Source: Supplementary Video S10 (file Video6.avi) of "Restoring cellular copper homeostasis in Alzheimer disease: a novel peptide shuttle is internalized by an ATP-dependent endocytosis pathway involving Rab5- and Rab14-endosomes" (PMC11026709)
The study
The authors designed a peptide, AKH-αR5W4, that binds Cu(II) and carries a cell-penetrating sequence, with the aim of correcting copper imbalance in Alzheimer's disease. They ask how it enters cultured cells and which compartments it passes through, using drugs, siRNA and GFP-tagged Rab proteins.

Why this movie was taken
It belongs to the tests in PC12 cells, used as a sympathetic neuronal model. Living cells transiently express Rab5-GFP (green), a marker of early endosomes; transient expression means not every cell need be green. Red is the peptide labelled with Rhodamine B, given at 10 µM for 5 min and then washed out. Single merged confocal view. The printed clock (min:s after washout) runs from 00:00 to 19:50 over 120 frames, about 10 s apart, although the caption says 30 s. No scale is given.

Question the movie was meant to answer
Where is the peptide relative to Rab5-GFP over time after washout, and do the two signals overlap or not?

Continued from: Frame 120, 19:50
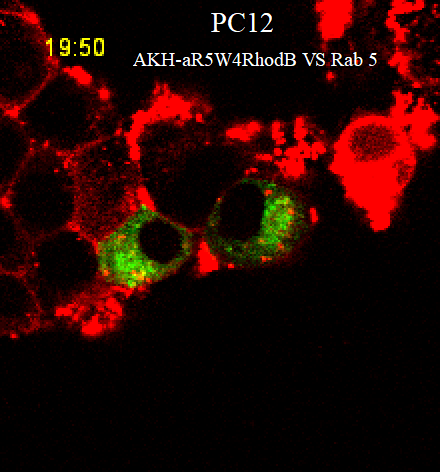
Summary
AKH-αR5W4 binds the PC12 surface strongly, and a minority reaches Rab5 early endosomes, where vesicles are known to fuse and sort cargo. At 00:00 peptide lines cell borders and forms saturated patches on exposed edges. Convincing mixed specks appear near the membrane by 00:30 to 01:10. Between 06:10 and 07:10 one speck is followed from just inside a Rab5 cell's edge inward, gaining Rab5 signal; it meets a second mixed speck, and only one is seen from 07:30, probably endosome fusion. Other specks stay beside the nucleus for minutes: a mixed one is followed from about 11:50 to 17:20, and a peptide-rich neighbour with little Rab5 from about 14:10 to the end. Peptide signal inside both Rab5 zones roughly doubles while Rab5 stays constant, but specks become less tied to Rab5-rich spots. One unlabelled cell holds diffuse cytoplasmic peptide from the start and is largely saturated by 10:00 to 12:00, so entry routes may differ between cells. Focus shifts explain many brief changes.

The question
Largely answered in direction, not in amount. Peptide and Rab5 overlap in a minority of sites, while most peptide stays at the surface and most Rab5 grains show no clear peptide. Overlap begins within the first minute. Of the peptide specks inside the Rab5 zones, about 74% sit on locally Rab5-rich spots in the first 3 min 20 s, against about 42% for random places in the same zones; this falls gradually to about 50%, against 43%, in the last 3 min 20 s. The same count falls less in the companion PC12 movies with Rab4 (89 to 78%) and Rab7 (84 to 73%). Peptide therefore probably meets Rab5 early and gradually dissociates from it. With two expressing cells, a merged view, dense Rab5 signal and drifting focus, the movie cannot separate shared endosomes from touching vesicles or show where peptide goes next.

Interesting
The peptide-filled cell brightens after washout, and its nucleus becomes roughly ten times brighter while the Rab5 cells' nuclei stay dark. Other arginine-rich peptides can cross membranes directly above about 5 to 10 µM (PMC5490399), and the dose here was 10 µM, so continued direct entry is possible; membrane damage, or glare and focus for the nucleus, are alternatives. The brightening is sure, its cause is not. Unsaturated z-stacks with a viability dye and endocytosis inhibitors would test this.

Surface patches on exposed edges persist for nearly 20 min. They could be a reservoir feeding the rise inside cells, or aggregates that never enter. Persistence is clear, function unknown. Photoactivatable peptide, heparin washes or a surface quencher would distinguish these.

Two perinuclear structures, one mixed and one poor in Rab5, stay side by side for about three minutes. This suggests an early endosome beside a carrier with little Rab5, or one past the Rab5 stage. In other cells Rab5 gives way to Rab7 as endosomes mature (PMC12203935). Confidence is moderate because grains overlap. Fast three-dimensional imaging with Rab5, Rab7 and Rab11 markers together, with and without nocodazole, would test it.

